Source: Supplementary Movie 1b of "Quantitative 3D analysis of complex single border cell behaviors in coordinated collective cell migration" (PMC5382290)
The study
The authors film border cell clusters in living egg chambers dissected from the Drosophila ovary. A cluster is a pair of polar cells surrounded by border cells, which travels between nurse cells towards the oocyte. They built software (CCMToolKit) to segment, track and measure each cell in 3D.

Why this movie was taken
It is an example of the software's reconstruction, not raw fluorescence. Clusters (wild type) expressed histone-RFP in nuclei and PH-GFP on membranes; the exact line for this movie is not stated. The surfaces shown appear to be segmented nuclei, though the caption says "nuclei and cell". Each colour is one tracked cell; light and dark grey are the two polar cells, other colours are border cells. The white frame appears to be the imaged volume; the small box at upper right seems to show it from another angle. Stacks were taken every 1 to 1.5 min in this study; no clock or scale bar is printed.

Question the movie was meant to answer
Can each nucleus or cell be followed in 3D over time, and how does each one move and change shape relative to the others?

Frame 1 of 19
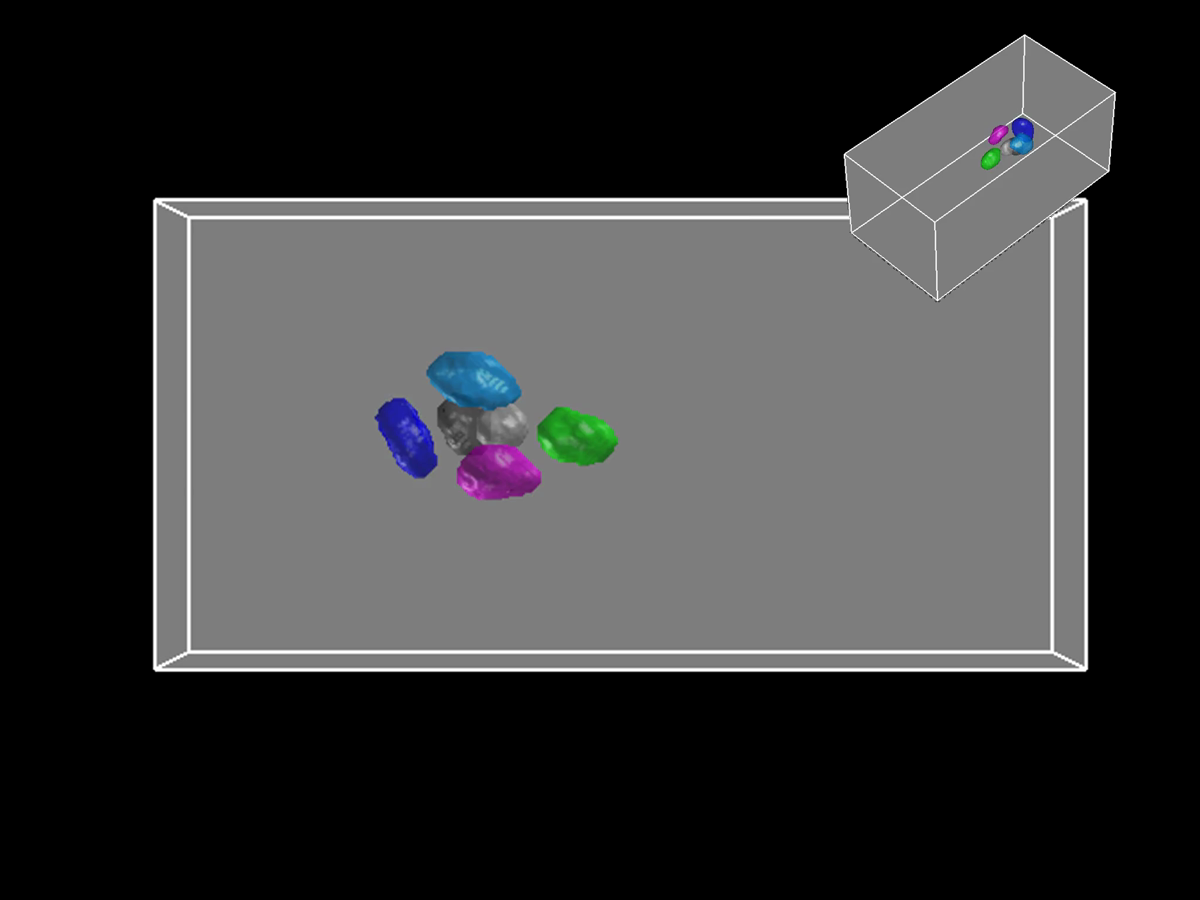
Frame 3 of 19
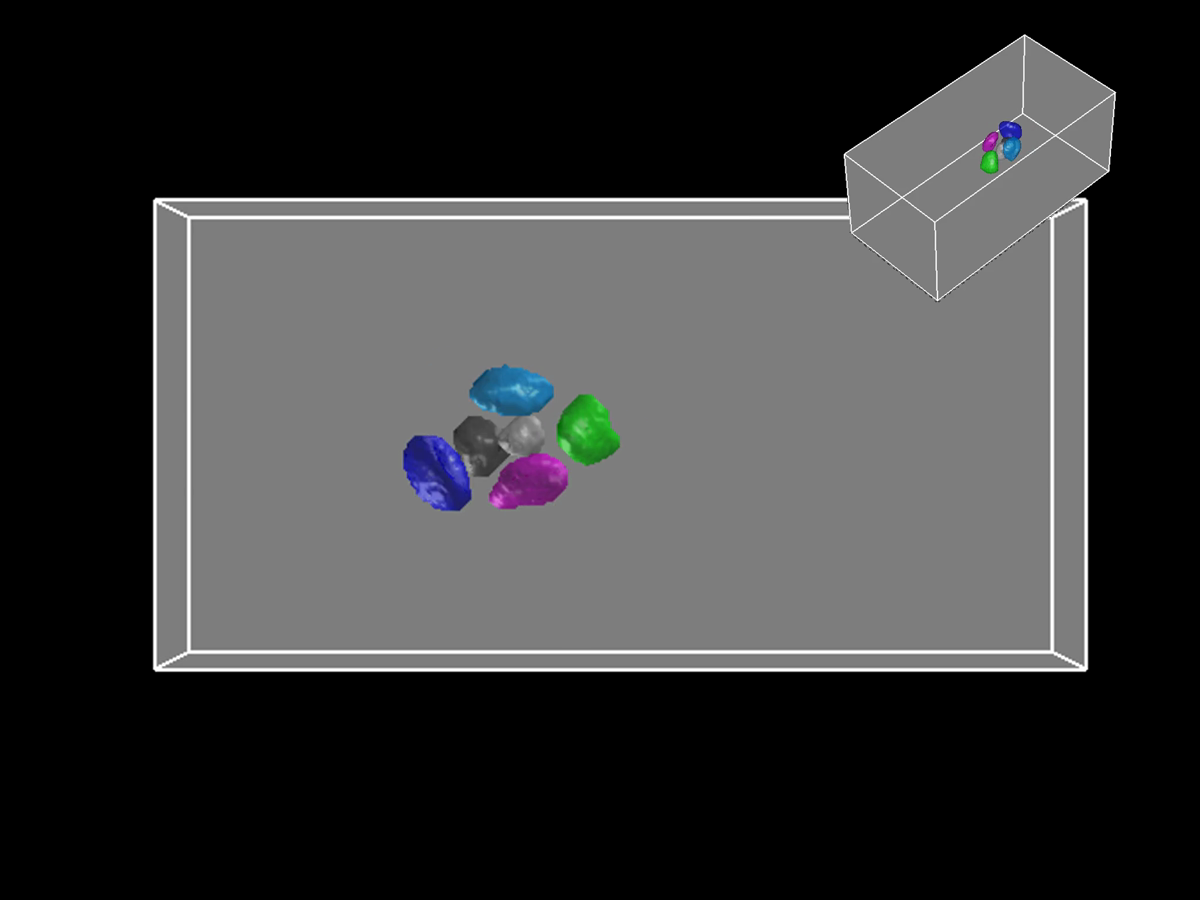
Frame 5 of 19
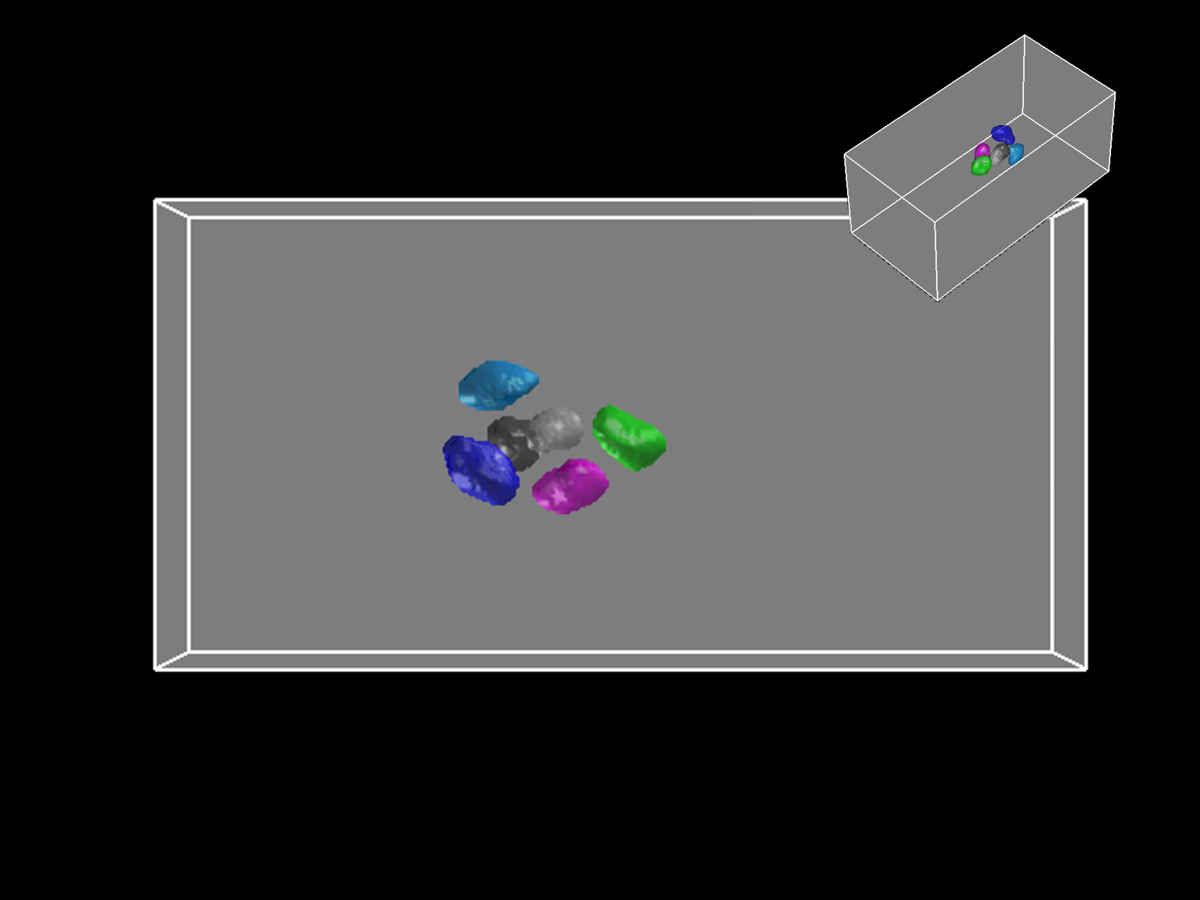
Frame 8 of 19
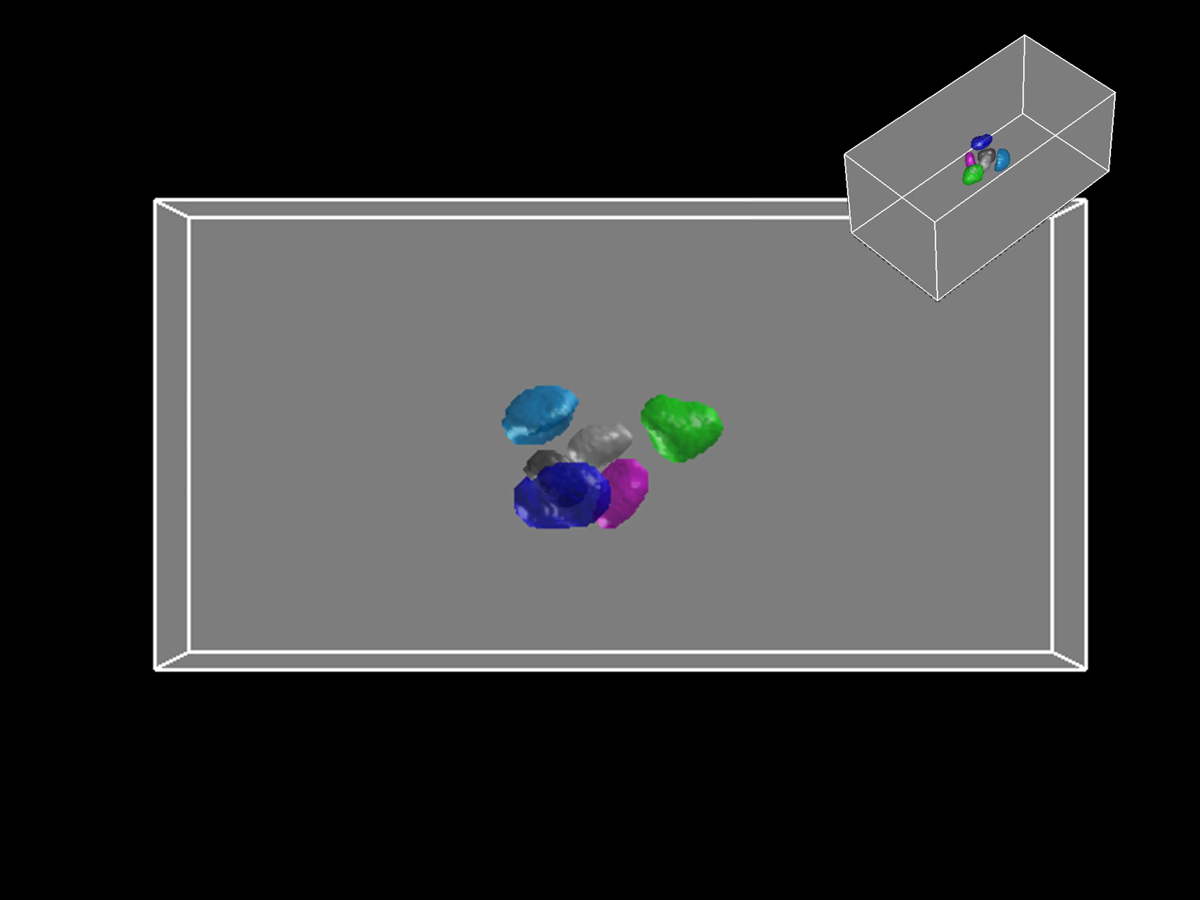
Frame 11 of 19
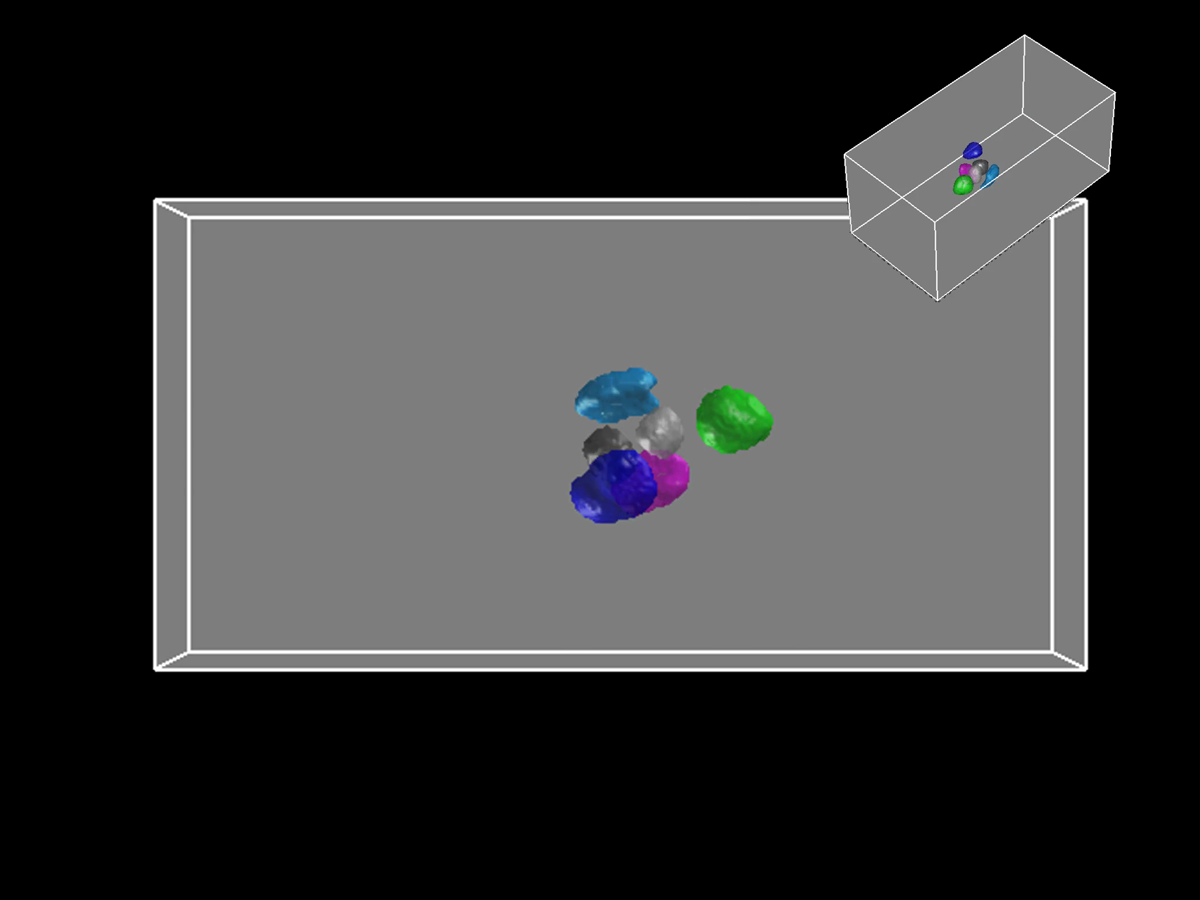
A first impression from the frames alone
The whole cluster rocks: it turns one way until about frame 8-11, then turns back past its starting orientation. The notes describe a lagging flanker, an overtaking rear cell and a slight late turn as separate events. Seen together, all three nuclear axes turn in the same sense and then all reverse. By eye, the flanker axis turns about 30 degrees by frame 8 and then roughly 75-80 degrees back. The leader-rear axis turns about 30 degrees and then about 35 back. The polar axis turns about 15-20 degrees and then about 40 back. Simple sliding of the flankers along the path would tilt the cross-path axis but not the leader-rear and polar axes, so part of the flanker reversal is probably rotation of the collective. The larger flanker swing shows that sliding or nuclear shift is added on top. Border cell clusters are known to rotate or tumble. A reversing swing with the same leader kept in front would be a different mode, perhaps steering or wriggling between nurse cells while the leader stays anchored.

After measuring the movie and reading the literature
Migrating cell cluster rocks behind one constant leader
In the one fly border cell cluster measured, the arrangement of nuclei swings about 30 degrees one way and then nearly 50 degrees back while the same cell stays in front, a rocking already mentioned in print and here mixed with cells sliding past each other.

Border cells crawl between nurse cells around a central pair of polar cells. The first reader saw, in coloured nuclei alone, that this cluster turns one way and then back. Measurement agrees, for one cluster and one swing. I tracked six nuclei in the main view and used the inset as a second camera to place them in 3D. All three axes turn and reverse: leader-rear 31 degrees then 38 back, flankers 34 then 80 back, polar pair about 24 then 46 back. The best single in-plane rotation rises to 32 degrees at frame 8 and falls to -16, whichever nucleus is left out. The green nucleus is foremost in 19 of 19 frames.

Whether this is a shared rotation is less certain. With all six nuclei, rotation explains 56% of relative motion out and 70% back (p about 0.05 and 0.01 or less). With the four border nuclei alone, which need no hand marks, it is not significant (p = 0.15 and 0.07). The rest is shortening and re-lengthening, movement of the rear nucleus in depth, and sliding flankers. Nurse cell surfaces in Movie 1a, the same cluster, turn by a few degrees at most, and opposite to the return. The whole-cell outline tilts to about 35 degrees by frames 10-12, later than the nuclei; late outlines are incomplete, so the whole-cell return is weakly supported. The cause is untested: swinging into gaps, an anchored leader or steering are inferences.

It did not repeat in three other clusters measured. Movie 7 turned nearly one way, to about 265 degrees; Movie 4 made far larger turns, and Movie 3 wavered with little net change, with its axis too near the line of sight for a clean test.

The source paper describes running, rotating and intermediate states, and says the polar axis in running 'will still vibrate a little bit'. Its rotating vector carries direction but is shown only as pooled averages, and Fig. 3a plots magnitudes, so none of the six main figures would show a reversal. A 2015 modelling paper already states that border cell clusters 'rotate or rock while moving', and links turning to gaps between nurse cells. This is therefore one measured example of known rocking, whose remaining new detail is an unchanged leader. The next step is signed rotation relative to nurse cells across the study's 42 clusters.

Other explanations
1. Cells rearranging without a collective turn (about 0.25). For: border-only p values of 0.15 and 0.07; flanker axis swings back twice as far as the others. Against: the polar pair and leader-rear axis reverse as well, and six-nucleus p on the return is 0.004-0.011.
2. Egg chamber turn or drift (<0.05). Against: nurse cell surfaces hardly turn (modest correlations 0.22-0.38), and the paper corrected drift.
3. Depth motion of the rear nucleus seen in projection (<0.05 as whole cause). Against: 3D azimuths show the same swing.
4. Nuclei shifting inside unturned cells (about 0.1). Against: cluster outline tilts too up to f10-12; paper reports nucleus-cell speed correlations 0.68-0.80. Not excluded for the return: late outlines omit parts of cells.
5. Segmentation errors (magenta bud f16, split light blue f17): single frames only, cannot make a trend over 8-11 frames.

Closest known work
PMC4395426 (opened), nearest: in vivo 'the border cell cluster has been shown to rotate or rock while moving, with different cells taking turns as the leading cell'; its model has the polar pair switching order several times, about 45 degrees of turn, and postulates turning at gaps between nurse cells. Same: rocking, polar turning, size, suggested cause. Left as new: a measured signed out-and-back in one real cluster with an unchanged leader.
PMC5382290 (source, opened): running/rotating, intermediate states, polar axis vibration; no reversal described in the parts read.
PMC8129793 (opened): tumbling scored as percent of frames in control and nonstop mutants; no reversing swing in the passages read.
PMC9556596, PMC12448311 (search openings only): Rac1 and TOR in collective movement.

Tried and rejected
First nurse-cell registration locked onto the fixed box lines; redone on the interior with a control. Automatic splitting of grey polar nuclei failed; replaced by hand marks. Per-cell whole-cell segmentation leaked between blue and magenta; replaced by cluster outline, which is usable to about f12 and poor later. Identity of Movie 1a tested: 6 of 6 nuclei fall inside its cluster outline in frames 1-13, 4-5 of 6 later where the outline is incomplete. Border-only rotation test not significant. Negative window cosines in Movies 3 and 4 are not counted as repeats because the axis passes near the view direction. Movie 7 showed one-way turning instead.

